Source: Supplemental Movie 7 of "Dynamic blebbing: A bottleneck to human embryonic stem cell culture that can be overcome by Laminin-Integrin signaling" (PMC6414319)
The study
The authors film dissociated human embryonic stem cells (H9 line) after plating and compare two kinds of surface blebbing: dynamic (blebs on healthy cells) and apoptotic (blebs during cell death).

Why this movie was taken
The text cites Movies 6 and 7 together for bleb timing in freshly plated cells and in cells first kept 1.5 h on uncoated dishes, which prevent attachment. From the order, Movie 7 is probably the second condition (the apoptotic sample), but the file's caption does not say so. Single panel, grey-scale, apparently phase contrast without a fluorescent marker; no drug is mentioned. The methods describe video at 30 frames per second recorded off the monitor of an incubator microscope (BioStation IM). Only about 49 of the 216 frames are distinct, and the change between first and last frames suggests time-lapse, so the real interval is unsure. No clock or scale bar is visible in the frames supplied.

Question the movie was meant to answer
How do blebs form and retract on these cells, and how do the cell's shape and brightness change over time?

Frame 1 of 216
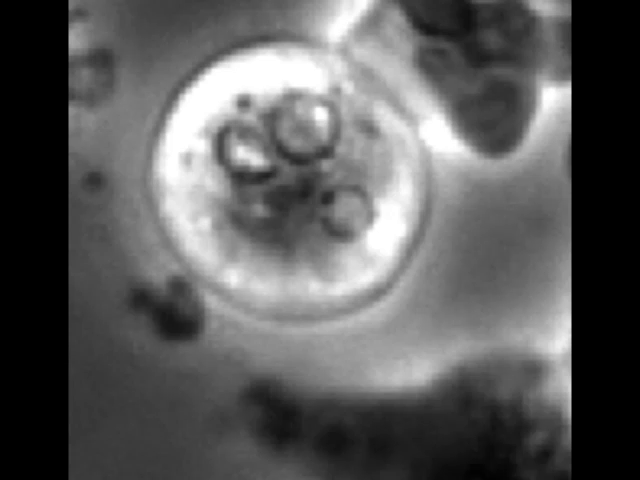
The cell at the centre is a human embryonic stem cell that has been dissociated from its neighbours, and its nearly circular outline suggests cortical tension with little or no spreading on the dish. Normally these cells live as an epithelial sheet held by E-cadherin and integrin contacts. From other work, dissociating stem cells activates RhoA/ROCK signalling, which contributes to their death (PMC3065488), probably through myosin II contractility. The contracting actin cortex pressurises the cytoplasm, and where membrane detaches from cortex or the cortex tears, a bleb swells out. In models drawn from other cells, a bleb expands for 10-30 s, then a new cortex forms under its membrane and myosin pulls it back over 1-2 min (PMC4632591). In apoptosis, caspase cleavage leaves ROCK1 permanently active and drives forceful contraction and blebbing (PMC8087448). The movie tests how this cycle runs, probably in a cell that was first denied attachment.

At present the cell is thick and rounded, with a phase-bright periphery and no bleb breaking its smooth profile. Several dark-rimmed round bodies lie over its darker, granular middle. They could be blebs on the upper or lower surface seen end-on, or vacuoles inside; their movement should help decide. The bright periphery argues against a lysed cell, but one frame cannot separate healthy from early apoptotic. Darker neighbouring cells or clumps lie close by, their condition unclear.

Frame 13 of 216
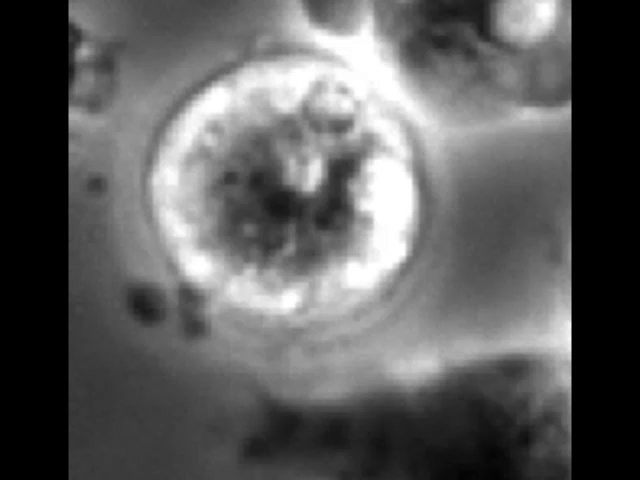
The rounded cell is probably blebbing over its upper or lower surface while its outline stays almost circular. The dark-rimmed bodies over its middle do not persist as a set: several give way to one sharply rimmed body and a bright patch, and then to a small body near the edge beside its neighbour and a bright, irregular one at the centre. This turnover favours blebs seen end-on over stable vacuoles, although moving vacuoles or rotation of the cell remain possible. If they are blebs, cortical actomyosin is still generating pressure and probably retracting some of them, but the recorded steps are too far apart to show any single bleb grow and shrink.

The granular, dark middle has widened and the bright periphery has become patchier, perhaps as cytoplasm redistributes or the cell changes height. The cell has not shrunk markedly or fragmented, so death is not evident. The adjacent dark cell also remodels: its rounded lobe broadens and then withdraws, so motility is not confined to the central cell.

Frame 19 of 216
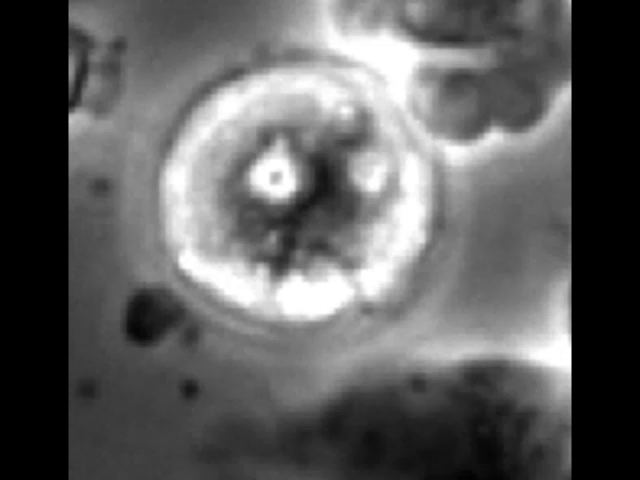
The central cell is still remodelling its surface or interior while holding its volume. Within one recorded step, the sharply rimmed body near its neighbour gives way to a smaller bright spot with a dark crescent, and two bright round bodies lie over the middle, one of them ring-like with a pointed tip. This further turnover fits blebs seen end-on, driven by cortical contraction, but moving vacuoles or a rolling cell remain possible, and a small focus change could also make a sphere look like a bright ring.

The brightest part of the periphery has moved from one flank to an adjoining side, so cytoplasm has probably shifted or the cell has turned. Its outline stays round and similar in size, without shrinkage or fragmentation.

The neighbour gives clearer evidence of blebbing: smooth, rounded lobes now bulge from its edge, as expected where pressurised cytoplasm pushes out weakly anchored membrane. Whether they retract will help separate cycling blebs from persistent ones.

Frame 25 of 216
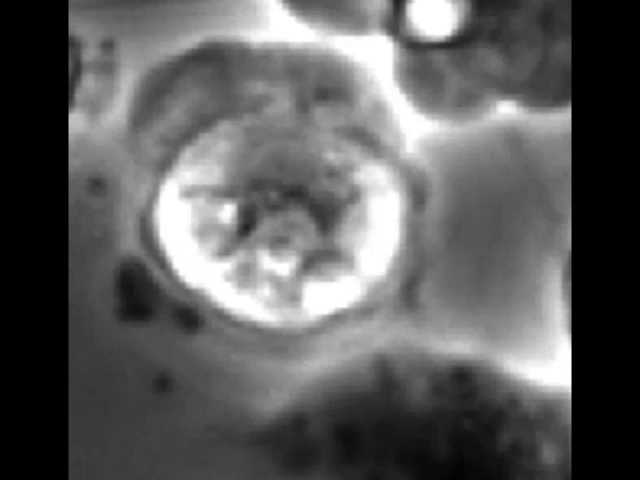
The central cell has broken its round symmetry, pushing out a broad, smooth-edged lobe on the side facing its neighbours. The bright periphery opens on that side and grey, textured material runs into the lobe, while the remaining bright body is smaller. This suggests cytoplasm flowing out of the thick body into a thinner, phase-dark region. A large bleb, formed where the cortex tore or membrane detached and contraction elsewhere supplied pressure, would produce this shape. Early spreading onto the dish is a real alternative, as is local swelling from a failing membrane; retraction would favour a cycling bleb. The change falls within one recorded step, so its speed is unknown.

The bright bodies over the middle have gone, replaced by finer granular structures, so they were not stable, though blebs and vacuoles still cannot be separated. The neighbour's lobes have flattened and broadened without withdrawing fully, and a highly refractile sphere now sits on or against it, possibly a bleb or a rounded cell.

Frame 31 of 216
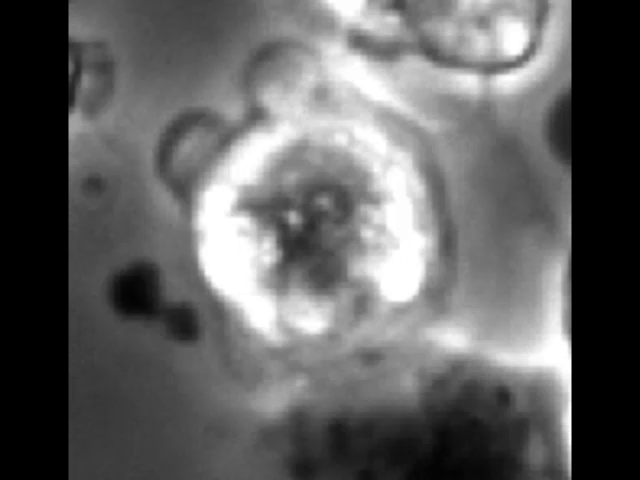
The central cell has pulled most of its broad lobe back and now carries two smaller, rounded blebs on the same flank, its first clear blebs in profile. The bright periphery has closed again where the lobe left it open, yet the thick bright body still covers about a fifth less area than it did before the lobe formed. Little of its width has been regained so far, so part of the cytoplasm probably still sits in the blebs and other thin margins, unless the body has grown taller instead. Retraction favours a bleb over stable spreading or passive swelling, and probably means that actin and myosin reassembled under the membrane. The new blebs may be fresh detachments at a weak stretch of cortex, or remnants of the lobe divided by uneven contraction; both fit within this single recorded step. Their pale interiors suggest few organelles.

The bright periphery now thins on the opposite side, where grey material extends toward the dark neighbour, perhaps a new outflow. Retraction shows working contractility but does not exclude early apoptosis, in which blebs can also retract. The neighbour that had lobes now presents a rounded, dark-rimmed, granular profile, so it too has remodelled, or another cell has moved in.

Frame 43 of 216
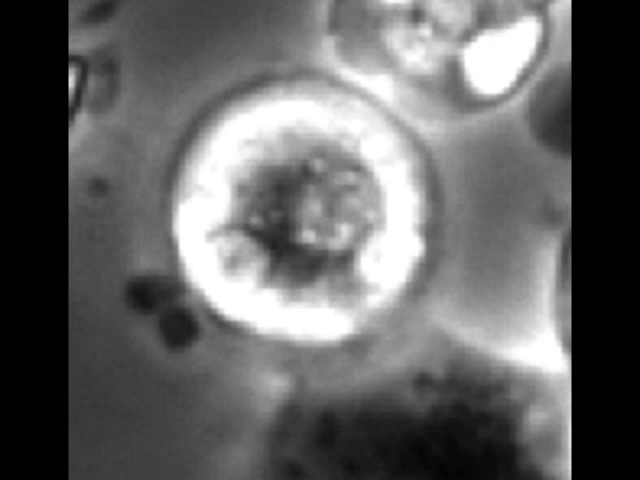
The central cell has taken back both profile blebs and rounded up again, completing a bleb cycle. Both blebs go within one recorded step, leaving a smooth outline slightly drawn out toward the lobed neighbour, and the cell then becomes nearly circular. No fragments remain where the blebs were, which favours retraction over shedding, probably by actomyosin rebuilt beneath the membrane. The bright body is somewhat broader and its rim nearly continuous, as expected if cytoplasm returned to a thick, rounded cell; the possible outflow toward the dark neighbour did not develop. Death is still not evident, though early apoptosis remains possible.

Near the cell edge, a small round body beside a dark cleft persists as the outline rounds, so it may be a vacuole or surface fold. A new rounded, granular area over the middle could be an end-on bleb or clustered organelles.

The neighbour meanwhile pushed out a smooth, pale lobe, and its refractile material then shifted toward that side, perhaps as contents flowed in or the cell turned.

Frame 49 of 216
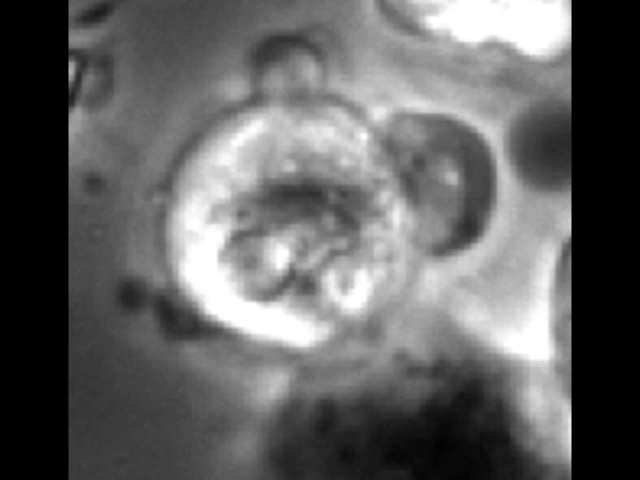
The central cell has started a new and stronger round of blebbing, pushing out two blebs where its outline was smooth. One is small and narrow-necked; the other is a broad dome bulging into the space below the lobed neighbour. Both appear within one recorded step, so their growth rate is unknown. The cell body is slightly smaller and its bright periphery has faded on the blebbing side, as expected if contraction drove cytoplasm into the blebs and thinned that flank.

The large bleb holds granules near the body but has a smooth, dark outer crescent. Cytosol may have run ahead of organelles, or the membrane may have detached again beyond a rebuilding cortex. Swelling from a leaky membrane is less likely while the opposite flank stays bright, but early apoptosis remains possible.

The rounded body near the cell edge now looks larger and dark-rimmed, still either a vacuole or an end-on bleb. The neighbour's pale lobe is gone and its bright mass has shifted away, so it has retracted or moved.

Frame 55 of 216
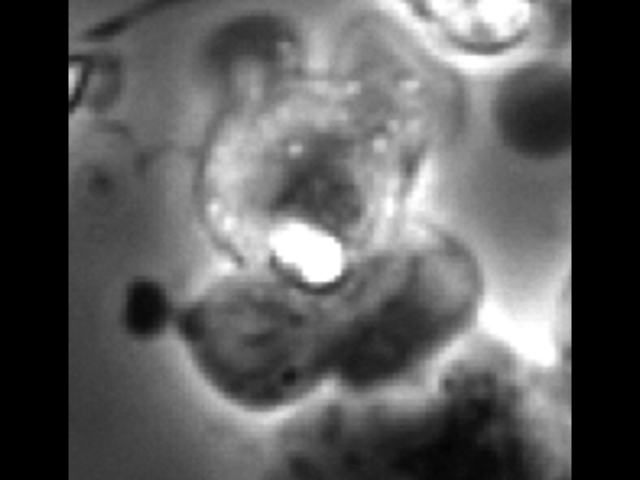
The central cell has escalated from separate blebs to deformation of nearly its whole surface. Two broad, dark-grey lobes now bulge toward the dark clump, from the flank that was smooth and brightest one recorded step ago. The bright periphery there has gone, and the lobes contain granules and mottled material, so cytoplasm with organelles has probably flowed out of the thick body under strong cortical contraction. A neighbour sliding into view, or early spreading, could also contribute.

The large side dome has gone, while the narrow-necked bleb's site carries a broader, dark-capped protrusion and a pale bulge lies beside it. Retraction with new blebs elsewhere fits, but so does a bleb travelling around the cell.

A compact, highly refractile body sits where the lobes meet the cell body, perhaps a squeezed, thick region or condensed contents. Lost brightness could also reflect swelling or failing volume control, making apoptosis more plausible, but the lobes keep smooth, sharp edges and show no obvious fragmentation. Recovery of the round, bright form would argue against death.

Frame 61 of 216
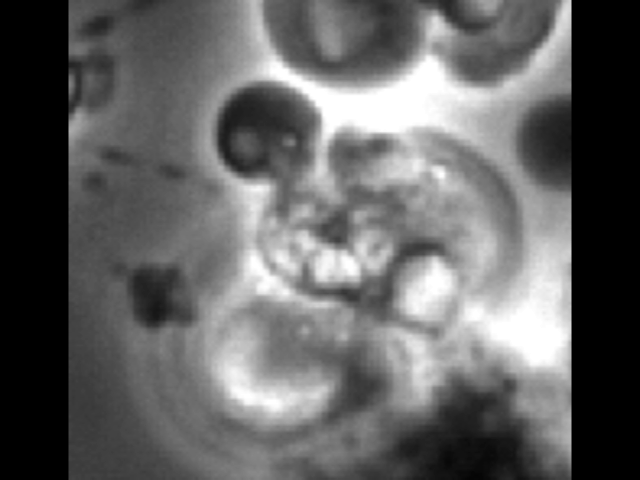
The central cell has not recovered its round, bright form: it now looks like a shrunken, mottled core surrounded by large blebs. The dark-capped protrusion has probably rounded into a sphere on a narrow stalk, and a broad, smooth lobe with a dark rim bulges from an adjoining flank. The two lobes beneath have given way to a single dome with a bright crescent, perhaps because they fused, retracted or thickened; the dome looks thick and out of focus, so a separate rounded cell is also possible. Strong cortical contraction would squeeze cytoplasm outward this way, while the narrow neck suggests a constricted base.

The single refractile body has been replaced by several bright clumps and a dark-rimmed sphere, which could be vacuoles, overlying blebs or condensing contents. Core shrinkage and a probably persistent stalked bleb make apoptosis more likely, but nuclear fragmentation is not shown. The small dark bodies beside the cell are probably debris rather than shed blebs, because similar bodies lay in nearly the same place while the cell was still smooth and round. Neighbours also look greyer and displaced, so movement may contribute.

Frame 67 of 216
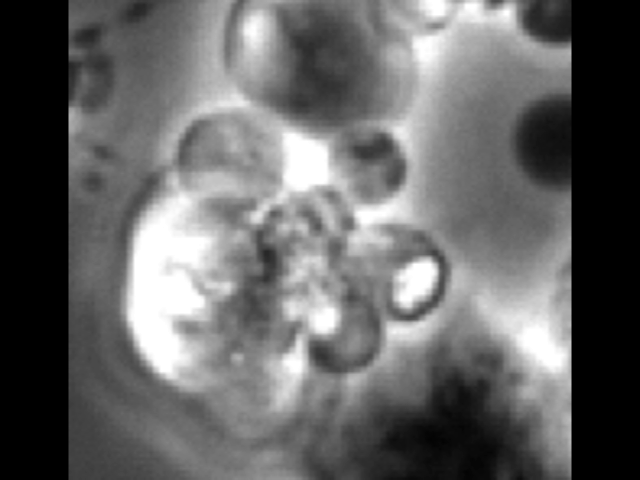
The central cell is still blebbing vigorously and has probably shifted much of its contents to one flank. A large lobe now bulges away from the dark clump, probably from the expanded or displaced lower dome, although a rounded cell pressed against the core would look similar. Its intense brightness suggests thick, dense cytoplasm, so this part is unlikely to have lysed; if it belongs to the central cell, the earlier loss of brightness was not a lasting, cell-wide failure.

On the opposite flank, the broad dark-rimmed lobe has gone and several smaller spheres crowd around the mottled core, one enclosing a very bright body. The lobe may have retracted while new blebs formed, or contraction may have divided it. The stalked bleb has given way to a paler, broader-based sphere, perhaps the same bleb filling with cytoplasm, so its earlier neck is weak evidence for persistence.

This rapid turnover requires an active cortex, but the cell has not rounded up. Apoptosis remains plausible; the spheres still touch the cell, so shedding of apoptotic bodies is not shown.

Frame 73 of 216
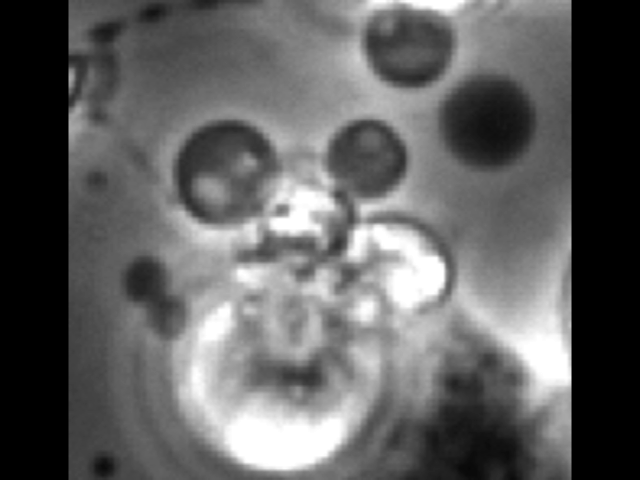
The central cell is partitioning into rounded lobes around a mottled, constricted core. The large bright body has shifted from the flank to the side nearest the dark clump and rounded up. If it is a lobe, cytoplasm was squeezed there or the whole cell turned; it is now nearly as wide as the original round cell, so a second cell beside a shrunken core fits too. On the other flank, the small sphere with a bright inclusion has given way to a broad, bright-filled lobe, probably by inflow from the core or merging of adjacent blebs. Such dense, bright lobes argue against general lysis.

Two spheres beside the lobed neighbour's former position appear to persist, now darker, rounder and sharply rimmed. The larger contains bright bodies, perhaps vacuoles or trapped organelles. If they are the same spheres, slow retraction makes apoptosis more likely and restores some weight to the earlier stalked bleb, though both still seem to touch the core.

The lobed neighbour has moved away or out of focus, and free dark spheres have drifted nearer. The small dark pair off the bright body is probably the debris that lay beside the cell before it blebbed, so it is not evidence of shedding.

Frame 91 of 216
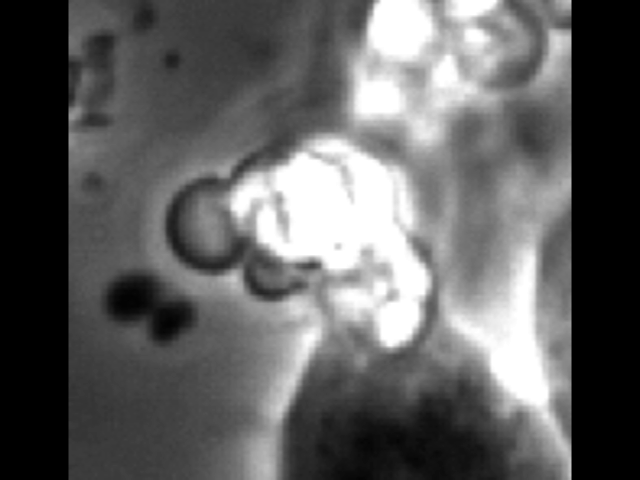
A compact, intensely bright, folded mass now covers the central cell's dark core, and the large bright body beside it has gone. That body first shifts outward, its contents gathering into a crescent away from the core, so it looks increasingly like a separate rounded cell. Within one recorded step it disappears from there while the bright mass appears over the core. The body may have swung or rolled onto the core, or another of the bright cells now gathered nearby may have arrived. The core contracting into dense, thick cytoplasm would also look this way, so condensation is not shown. Detachment or rupture of the outlying body cannot be excluded either, but no remnant is visible.

The dark clump has meanwhile widened and its edge now reaches the underside of the core, so the neighbours are moving or spreading as the central cell rounds into lobes. A general change of focus is a weak explanation, because fixed debris keeps its sharpness.

The bright-filled lobe persists on one flank. A large, pale sphere remains on the other, probably the earlier one with fewer inclusions, beside a smaller bleb. Such persistence favours apoptosis over dynamic blebbing, but nuclear fragmentation and shedding are still not shown.

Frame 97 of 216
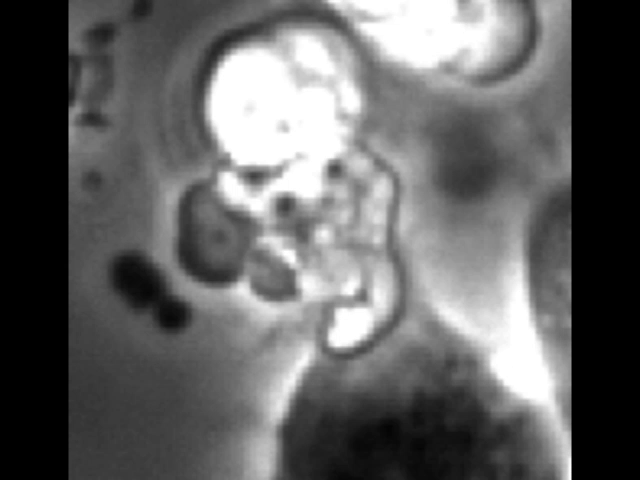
The central cell's core is exposed again as a very large, bright, rounded body now sits against the side opposite the big dark neighbour. The core is grey, granular and pitted with small dark round spots, perhaps vacuoles or gaps between folds. The bright body has a similar bright area to the mass that covered the core one recorded step ago, and it rivals the core in size, so most simply a rounded cell has moved off the core. A giant lobe filled by contraction through a weak stretch of cortex would look similar, since no clear margin separates the two. On either reading, the core's previous brightness was not irreversible condensation.

The two spheres on the flank persist but look darker and less round, while the bright-filled lobe has narrowed to a crescent with one bright inclusion. Spheres that last while the rest deforms suggest a local cortex too weak to retract them, which keeps apoptosis likely. Shedding is still not shown.

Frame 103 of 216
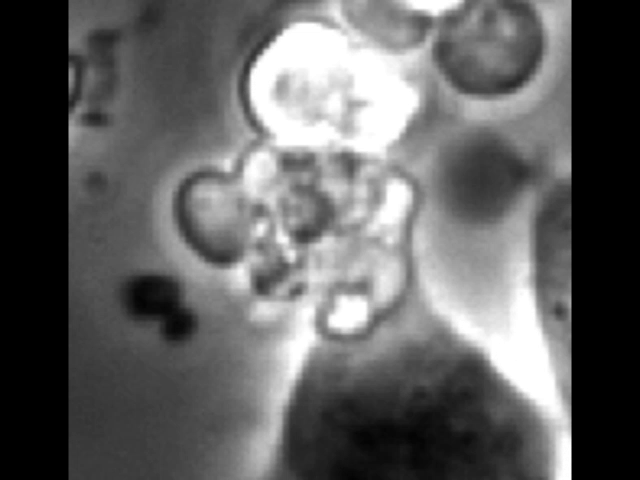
The central cell's grey, mottled core and the large bright body beside it are now more clearly divided. The bright body shifts toward the rounded neighbours and shows internal texture, but stays highly refractile, so its contents have not leaked away. Its drift toward the neighbours suits a separate cell rolling along the core; a lobe cut off by a tightening cortical ring remains possible.

In the core, the small dark spots give way to a larger, dark-rimmed round body, perhaps an end-on bleb or merged vacuoles. The larger flank sphere persists but is paler, while the smaller one has lost its smooth outline to irregular dark and bright pieces, as if it had collapsed, retracted or broken up. The crescent lobe now has two bright bodies, probably redistributed contents. This uneven behaviour, without rounding up, strengthens the case for apoptosis, though nuclear fragmentation and shedding are not shown.

A dark, sharply rounded neighbour now occupies the place of the bright cell beyond; that cell either lost refractility, possibly through lysis, or is another cell.

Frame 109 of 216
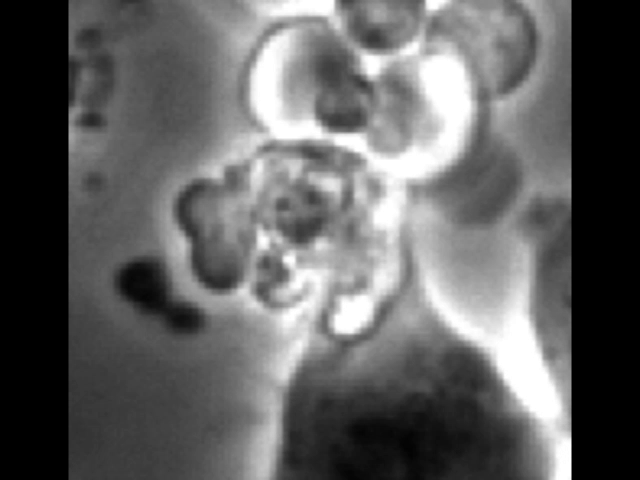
The bright body beside the core is now most likely a separate rounded cell, or a pair, rather than a lobe of the central cell. It widens into two parts, each with a bright outer crescent around grey, rounded contents, and the core presents its own continuous dark margin where they meet. The bright pair is itself remodelling, perhaps by blebbing over its surface or by two cells rolling apart.

The central cell keeps its mottled core, and the dark round body in it persists, now with distinct dark spots, so a vacuole or condensed content is more likely than a brief bleb. Its large flank sphere has become a notched, two-lobed bleb, probably through uneven cortical contraction or a second bleb beside the first. The smaller one regains a rounded rim, arguing against break-up. Long-lasting blebs that deform without being withdrawn still favour apoptosis, but shedding and nuclear fragmentation are not shown.

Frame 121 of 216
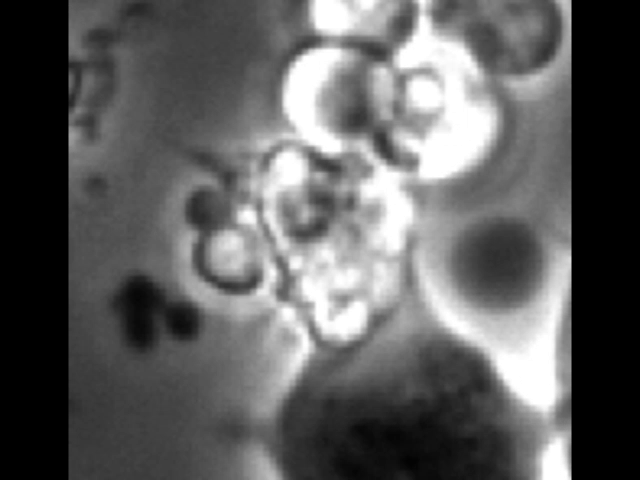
The central cell is contracting into a narrower, brighter body while its long-lasting flank bleb divides into two spheres. The notch deepens first, leaving a small dark sphere beside a larger, dark-rimmed one; both then shrink somewhat, and the larger gains a bright centre. A continuous dark margin now runs along the core, with a bright gap between it and the larger sphere. This looks like constriction at the bleb base, probably by cortical actomyosin, and is the strongest hint yet of apoptotic-body formation, though a thin connection could be hidden and no sphere has drifted free.

The smaller inclusion-bearing bleb has gone, probably drawn into the core as its outline tapered. Brighter clumps fit denser, thicker cytoplasm, while the dark round body persists as a ring with a paler centre, which suits a vacuole better than condensed chromatin.

The bright pair changes independently: one member persists while the other's place is taken by a smaller sphere, then by a larger body containing a ring-like inclusion. This supports separate cells that are blebbing or exchanging positions.

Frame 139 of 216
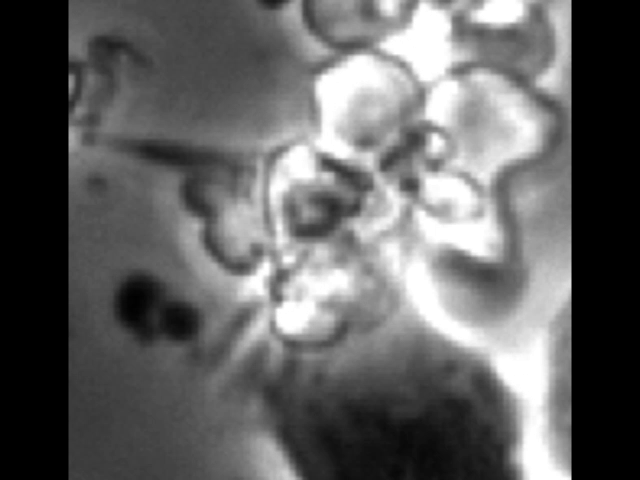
The flank blebs are flattening and running together rather than separating from the central cell. The two spheres shrink and open into one scalloped margin with a pale interior facing the core. This weakens my earlier suggestion of apoptotic-body formation; incomplete retraction under uneven cortical tension, or collapse of a weakened bleb, fits better.

A thin process that starts at the flank blebs now grows outward and darkens. Its free tip advances away from the cell at each recorded step, by about a third of the original round cell's width in all. A tip that moves outward suggests that the central cell is extending it, as an adhesive protrusion would, although a process entering focus could look similar. Streaks also appear beside the dark clump, and their owner is unclear.

The core has not rounded up. It loses brightness toward its bright neighbours while a smooth, bright lobe fills out at its lower end, so cytoplasm has probably redistributed. The ring-like body persists, still best read as a vacuole.

The bright neighbour blebs more vigorously: its single crescent splits into two lobes, and the lower one then broadens and partly covers the dark sphere, probably through cytoplasm flowing in, though an overlapping cell could contribute.

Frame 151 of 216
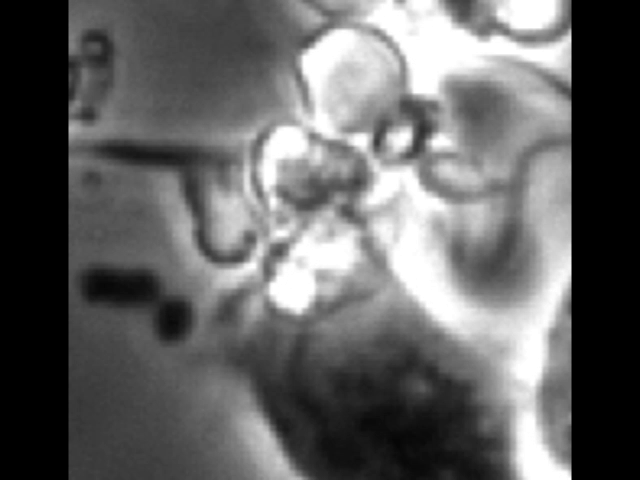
The flank blebs of the central cell have finished merging into one smooth, U-shaped lobe beneath the thin process. The notch between them disappears and the lobe narrows, but it is neither withdrawn nor pinched off. This supports fusion over apoptotic-body formation, with a cortex that reshapes the lobe without retracting it. In the core, the ring-like body blurs into a granular dark band, so a stable vacuole is now less certain. The lower end keeps a very bright, rounder body, so dense contents are still held there.

The bright neighbour changes most: its middle darkens first, then its margin sweeps outward and most of its brightness fades. It is probably thinning as cytoplasm flows into a broad lobe or as it spreads, though swelling from membrane failure would look similar. The rounded cell beside it stays bright, so refocusing alone is unlikely. Between them, dark strands have been replaced by a small, dark-rimmed sphere, perhaps a bleb of unclear owner. The streaks by the dark clump have shortened, which weakens the case for growing protrusions there.

